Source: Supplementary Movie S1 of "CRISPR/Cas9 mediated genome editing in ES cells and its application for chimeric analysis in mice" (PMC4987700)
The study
The authors edit genes with CRISPR/Cas9 in mouse embryonic stem cells (ESCs), inject mutant clones into wild-type 8-cell ICR embryos, and examine the mutant cells directly in the resulting chimeric mice. One gene tested is Dnajb13, which encodes a radial spoke protein of the 9 + 2 structure.

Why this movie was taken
To examine sperm from chimeric mice made with ESCs carrying biallelic Dnajb13 mutations (em2/em2). Cells were collected from the cauda epididymis and incubated in TYH medium for about 10 min before observation. This is a single-panel, greyscale DIC (transmitted light) view. ESC-derived sperm carry EGFP in the acrosome, but fluorescence is shown in a separate companion movie (S2), so DIC alone does not distinguish mutant cells from any host-derived sperm. Frame interval, duration and scale are not stated; no clock or scale bar is visible in the first and last frames.

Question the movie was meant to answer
What do the cells in this sperm sample look like, and what movement, if any, do they show?

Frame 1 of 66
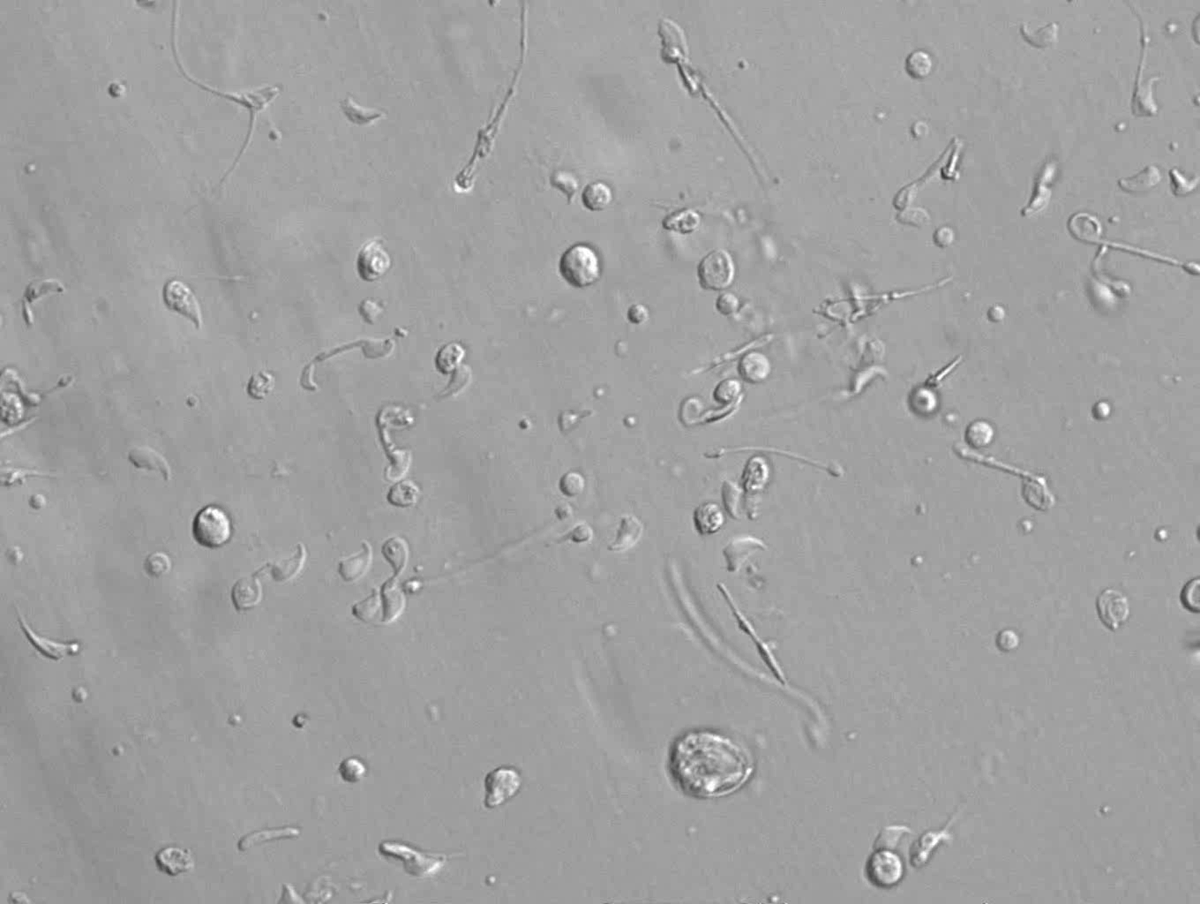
Mouse sperm carry a hooked, crescent-shaped head on a long flagellum whose midpiece is wrapped in mitochondria. Inside the tail runs a 9 + 2 axoneme: dynein arms slide the outer doublets, and radial spokes relay control from the central pair so that the sliding becomes a travelling bend. DNAJB13 is a radial spoke protein, so the experiment asks whether germ cells lacking it can still build and drive a flagellum. Cauda sperm are normally fully assembled, and after about 10 min in TYH most would be expected to swim.

This epididymal sample is instead dominated by malformed cells. Many hooked heads have no visible tail or only a short, thick, bent stub, and some are joined to other heads or rounded bodies through short stalks, perhaps retained cytoplasm or incompletely separated spermatids. Other tails are looped, kinked or irregularly thickened, suggesting failed flagellar assembly, although breakage could add to the fragments. Round cells and a large granular cell are probably shed immature germ cells, residual cytoplasm or other luminal cells. A few long, slender flagella remain, including a faint curved one that may be out of focus or beating. DIC cannot assign genotype, and one frame cannot establish motility.

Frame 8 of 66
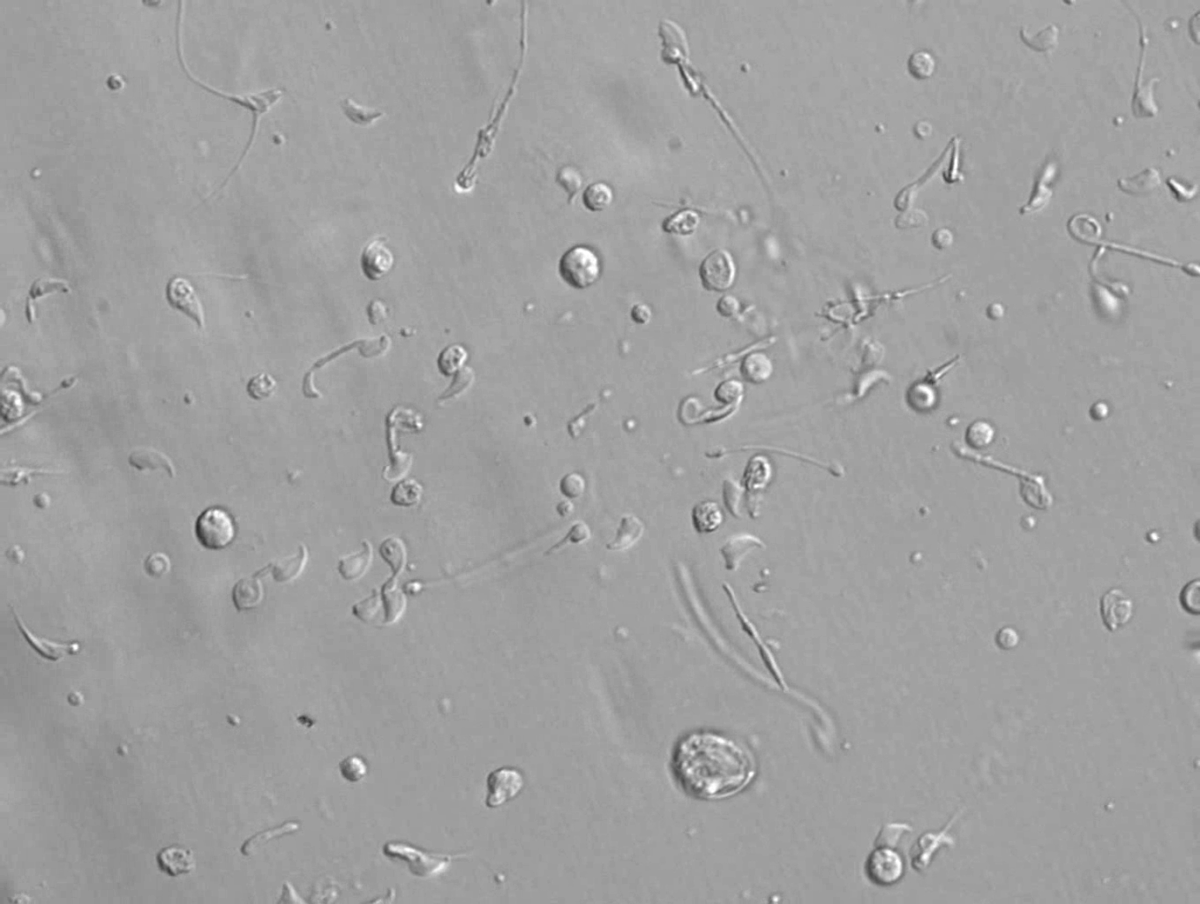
No flagellum here visibly generates a travelling bend, and no sperm swims. The looped tail and the thick stubs keep their curvature from frame to frame. A beating mouse sperm would normally be caught at different bend phases even if frames were widely spaced, so these axonemes are probably not producing effective dynein-driven bending. The faint curved flagellum also roughly holds its shape while shifting slightly alongside a neighbouring fragment, so it is better read as out of focus and drifting than as beating.

The clearest movement is a rotation. The hooked head joined to a thick, bent stub turns by roughly 14 degrees, and its head and stub turn together, so the joint between them does not flex. A cell swung by the medium would do this, whereas an active stub should bend relative to its head. Round cells and detached heads mostly shift by small amounts in the same direction, as expected from slow flow with Brownian motion added. Stillness fits missing radial spoke function, but badly built tails or dead cells would look the same, and DIC cannot show which cells are mutant.

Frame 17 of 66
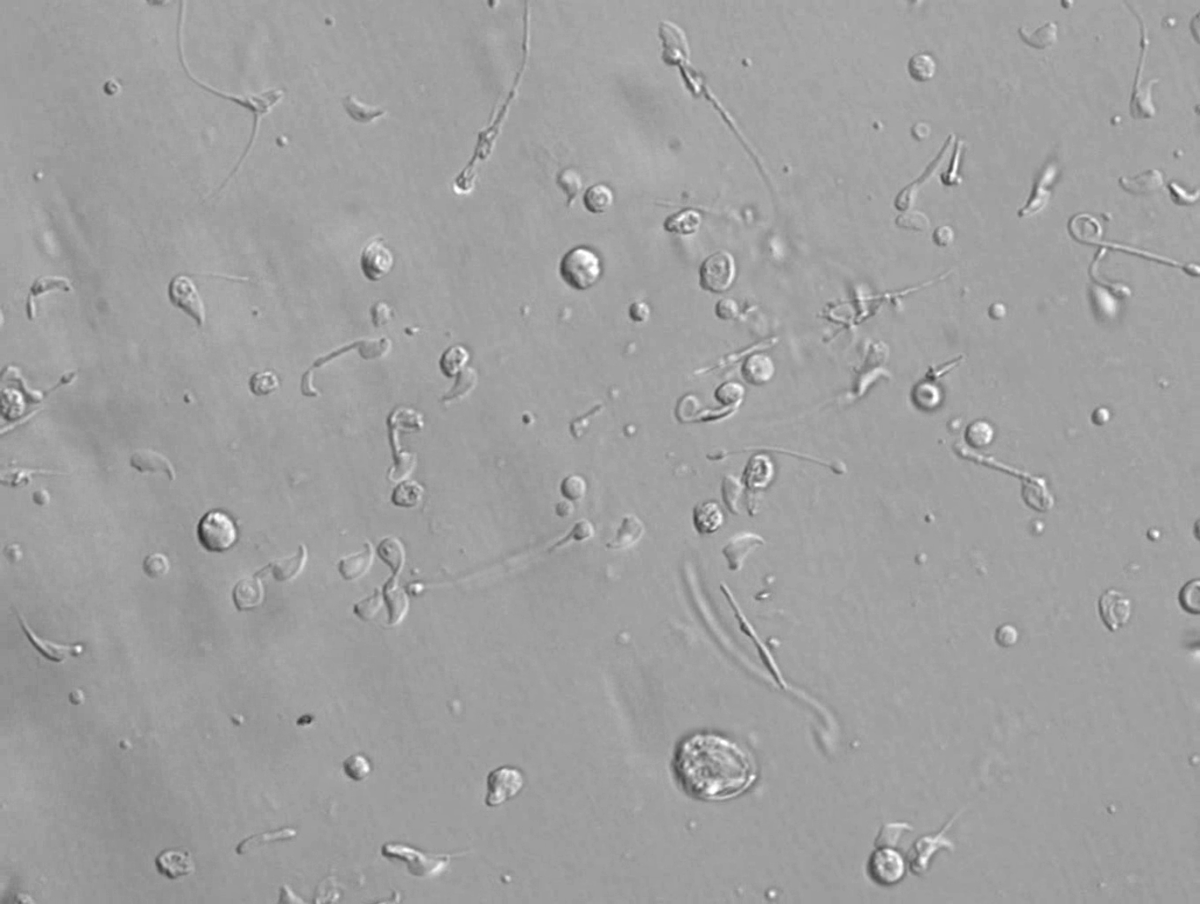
The sperm remain immotile, and adhesion to the glass is a poor explanation for it. A live mouse sperm held by its head normally keeps lashing its free tail, yet the looped tail keeps its loop, the long tails keep their curves, and the short stubs stay rigid. Their axonemes are therefore probably not generating coordinated bending, whether because radial spoke control is missing, the tail is badly built, or the cell is dead.

The remaining motion still looks passive: small bodies and fragments shift slightly in different directions, as thermal jostling and weak local flow would cause, while the large granular cell stays put. One end of the faint curved flagellum moves a little closer to the neighbouring fragment while the other barely moves, suggesting a slow pivot with no wave along its length. The round body bearing a short stub shifts as a unit, so the two are probably physically attached, perhaps by retained cytoplasm.

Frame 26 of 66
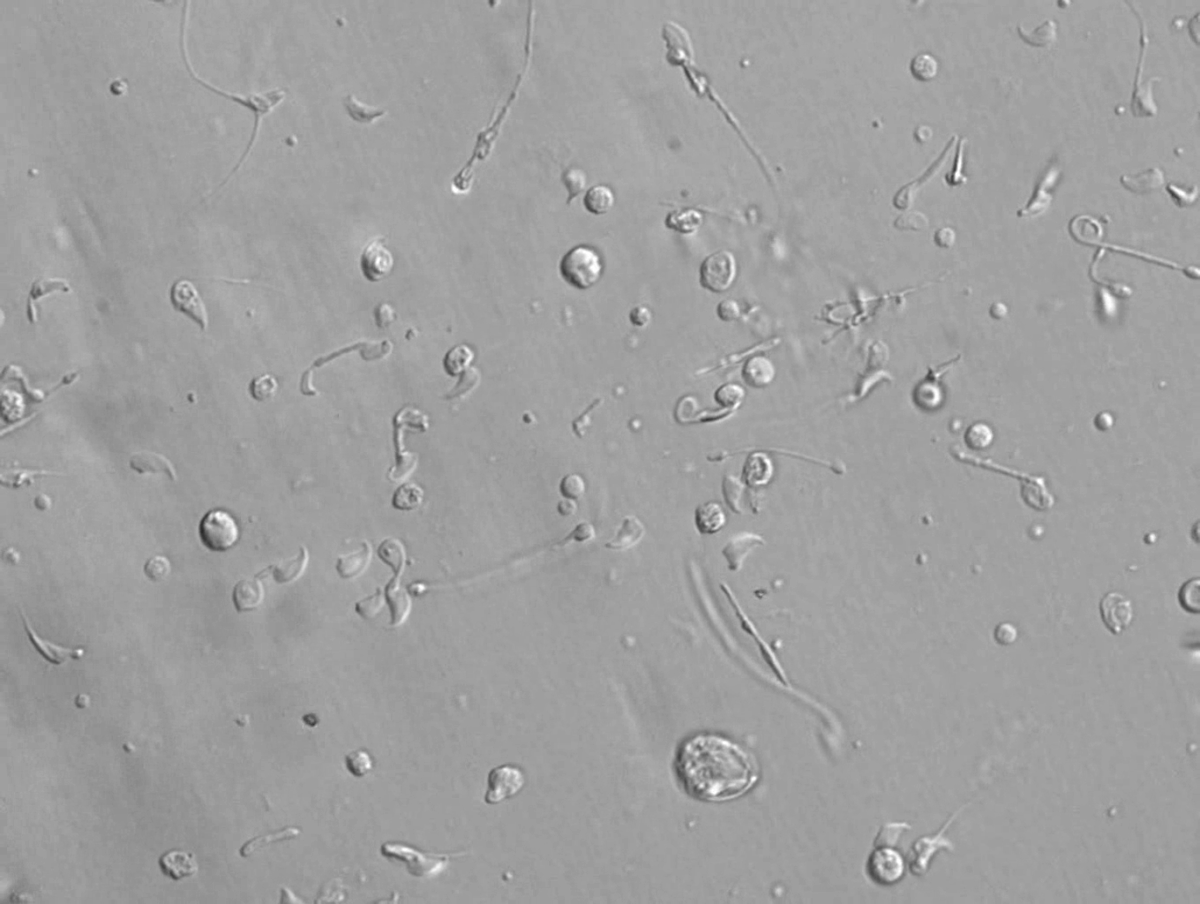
The sperm still generate no flagellar wave, and what moves here is carried by the medium. Small free bodies shift furthest, mostly in one direction though a few go the other way, while large cells and most hooked heads barely move, as expected of weak flow plus thermal jostling rather than propulsion. A small dense particle also turns from elongated to rounder in profile, so it is probably tumbling.

Beside the teardrop-shaped head, the thin filament looks as if it has come away, but it has not: its brightest stretch stays the same distance from the head while both drift together, and only the part nearest the head has faded, probably by tilting out of focus. That shared drift makes it more likely to be this cell's own slender tail, although a detached filament in the same current could move the same way, and no junction is visible. It stays nearly straight throughout, so it is not beating.

The faint curved flagellum shifts as a whole over this interval, both ends by similar amounts, with its curve preserved. These movements cannot separate dead cells from living ones with nonfunctional axonemes.

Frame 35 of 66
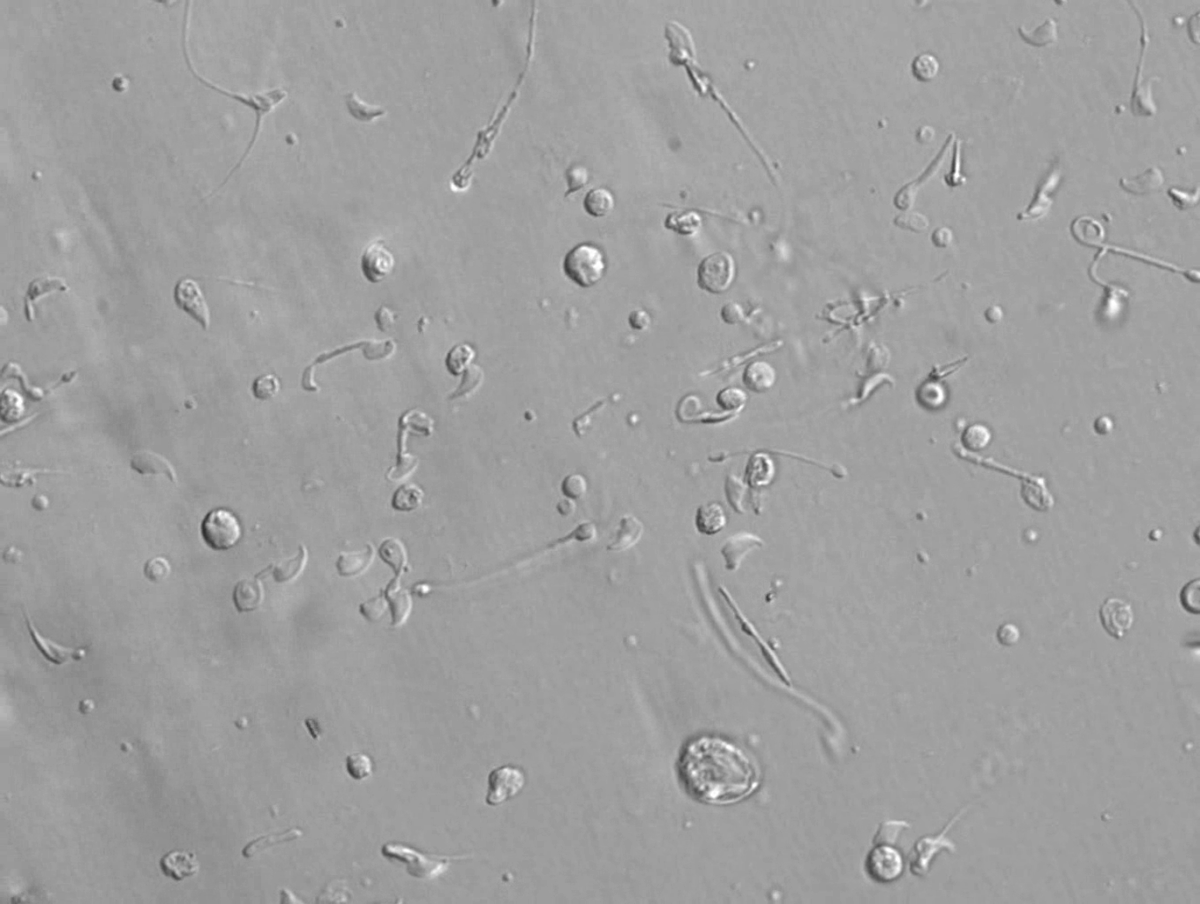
The sperm still show no active bending, and the movement over this interval is rotation and slow drift. The looped tail and the kinked tail with its bulky midpiece keep their curvature. If dynein is still active in these axonemes, it is not producing a visible wave.

Several cells turn as stiff units. On the round body with a stub, the stub tilts over while staying attached, as if the pair were rolling together, and the stub itself does not flex. The hooked head with the thick, bent stub turns several degrees further, head and stub again by similar amounts. The small body at the end of the curved stalk beneath the looped tail also changes profile, probably by rolling. The dense particle swings back to an elongated profile, supporting tumbling. Most bodies creep in one common direction while a minority of small ones move differently, which suits weak flow with local disturbance and thermal jostling.

The faint curved flagellum brings one end closer to the neighbouring fragment while its other end barely moves, so slow pivoting accompanies its drift. The filament by the teardrop-shaped head keeps its distance and drifts with the cell, its near end still dim.

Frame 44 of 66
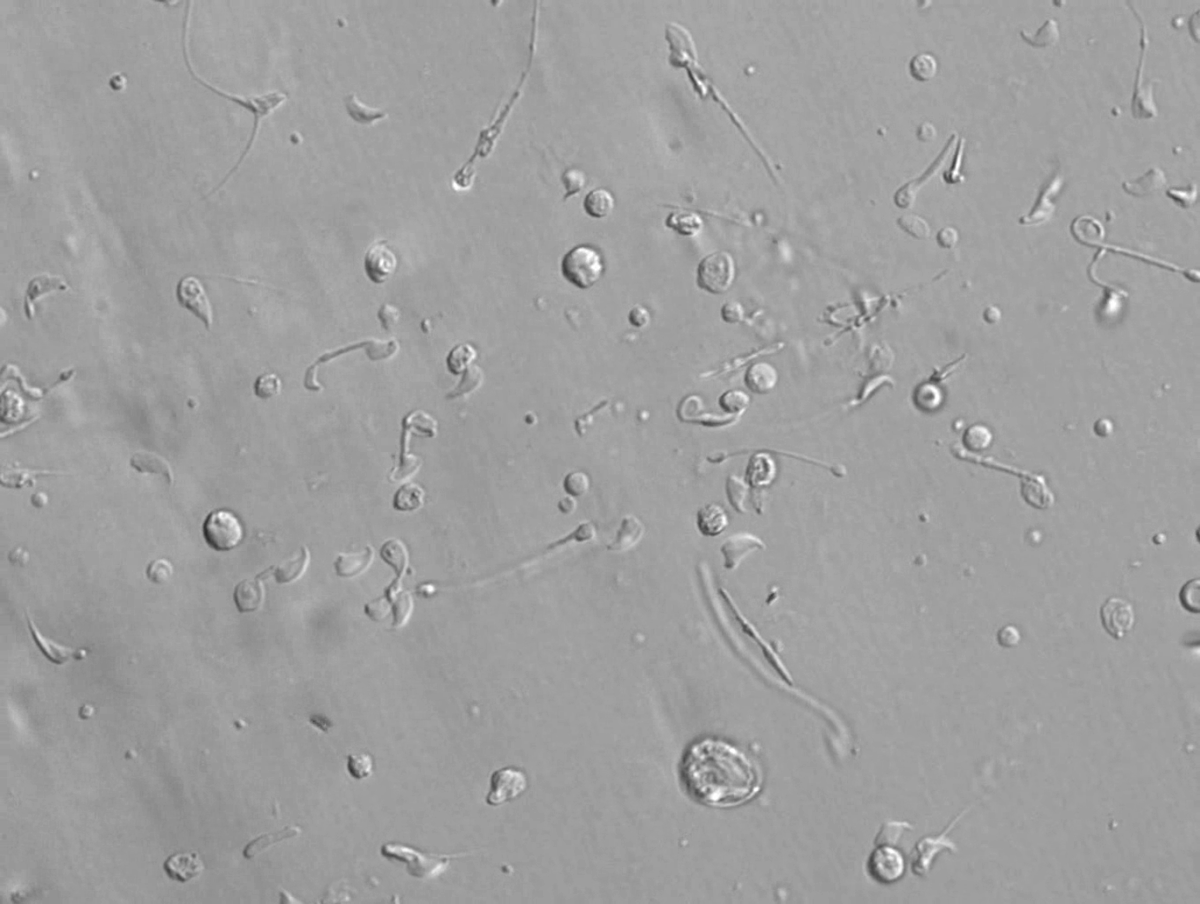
The sperm still produce no flagellar beat. The looped tail and the kinked tails keep their curvature, so their axonemes remain mechanically silent. The long tail between the head groups is different: nearly straight at the start, it is now gently bowed, because its beaded end has been creeping toward the other end, which moves much less. No bend travels along it and nothing reverses, so it is probably being pushed passively into a bow between its two ends, although very slow active bending or tilting cannot be excluded.

The near end of the filament beside the teardrop-shaped head is becoming visible again while the filament as a whole keeps its distance from the cell. It is probably that cell's own slender tail tilting through focus, though attachment remains unproven.

Other motion remains passive. The faint curved flagellum moves a little, mostly as a whole, with its curve preserved. The dense particle turns to a flatter orientation without travelling far, and most bodies creep in one direction with a few exceptions. Most malformed heads and large cells barely move. None of this separates a Dnajb13 defect from cell death.

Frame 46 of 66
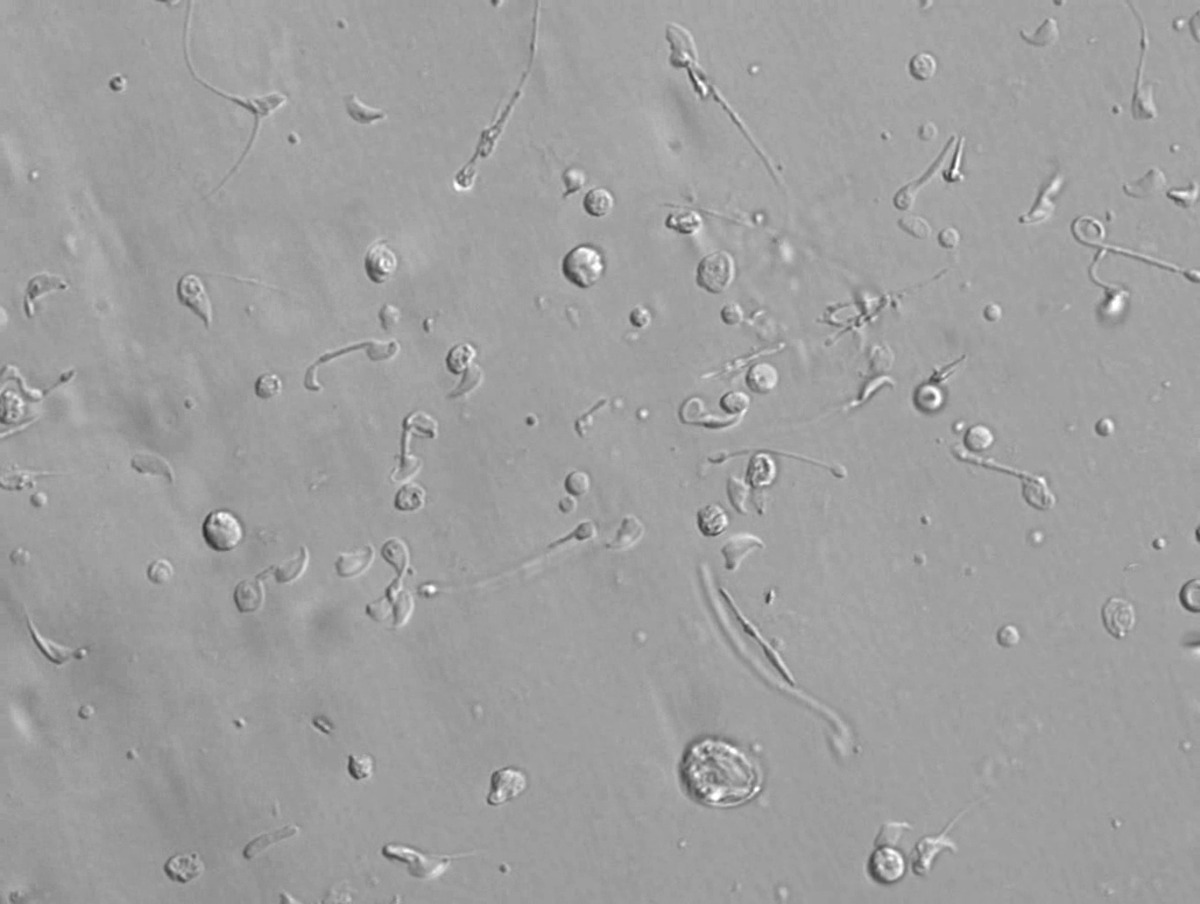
The sperm did not visibly change over these three consecutive frames. The looped tail, the kinked tails, the long tail between the head groups and the faint curved flagellum all keep their curvature from one frame to the next, so no bend starts or travels along any of them. The teardrop-shaped cell and its thin filament also keep the same arrangement, which leaves open whether that filament is its tail.

Only the smallest objects turn noticeably: the dense speck beside the faint flagellum tilts more upright, and a second dense particle below the joined heads changes profile, both with little displacement. Random thermal rotation falls steeply with size, so tiny debris can tumble while whole cells and long tails look still. Such motion needs no dynein activity and says nothing about viability. The stillness is consistent with a Dnajb13 defect but does not establish one.

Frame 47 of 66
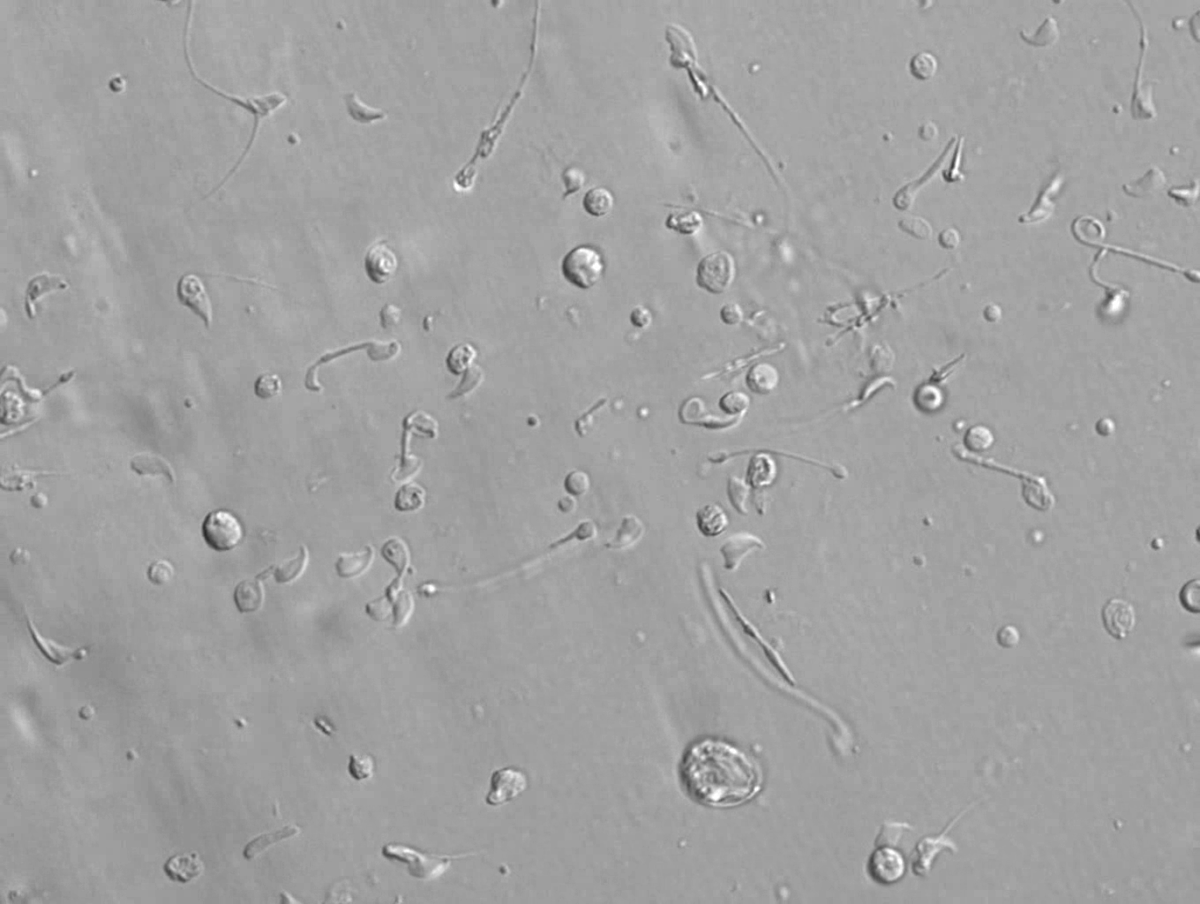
The sperm did not visibly change over this single frame step. The hooked heads joined by stalks, the head with a stiff, bent stub and the looped tail all keep their shapes, and no flagellum starts or carries a bend. One step is too short to exclude very slow bending, but it matches the absence of beating at every longer interval, so these axonemes are probably not producing effective bending.

The only motion that stands out is in the smallest objects. The dense speck beside the faint flagellum tips by about 20 degrees, passing just beyond upright while staying elongated, which fits continued tumbling. The filament by the teardrop-shaped head keeps its place relative to the cell and stays nearly straight, so this step does not settle whether it is that cell's tail. None of this requires dynein activity, and it cannot separate a Dnajb13 defect from poor tail assembly or cell death.

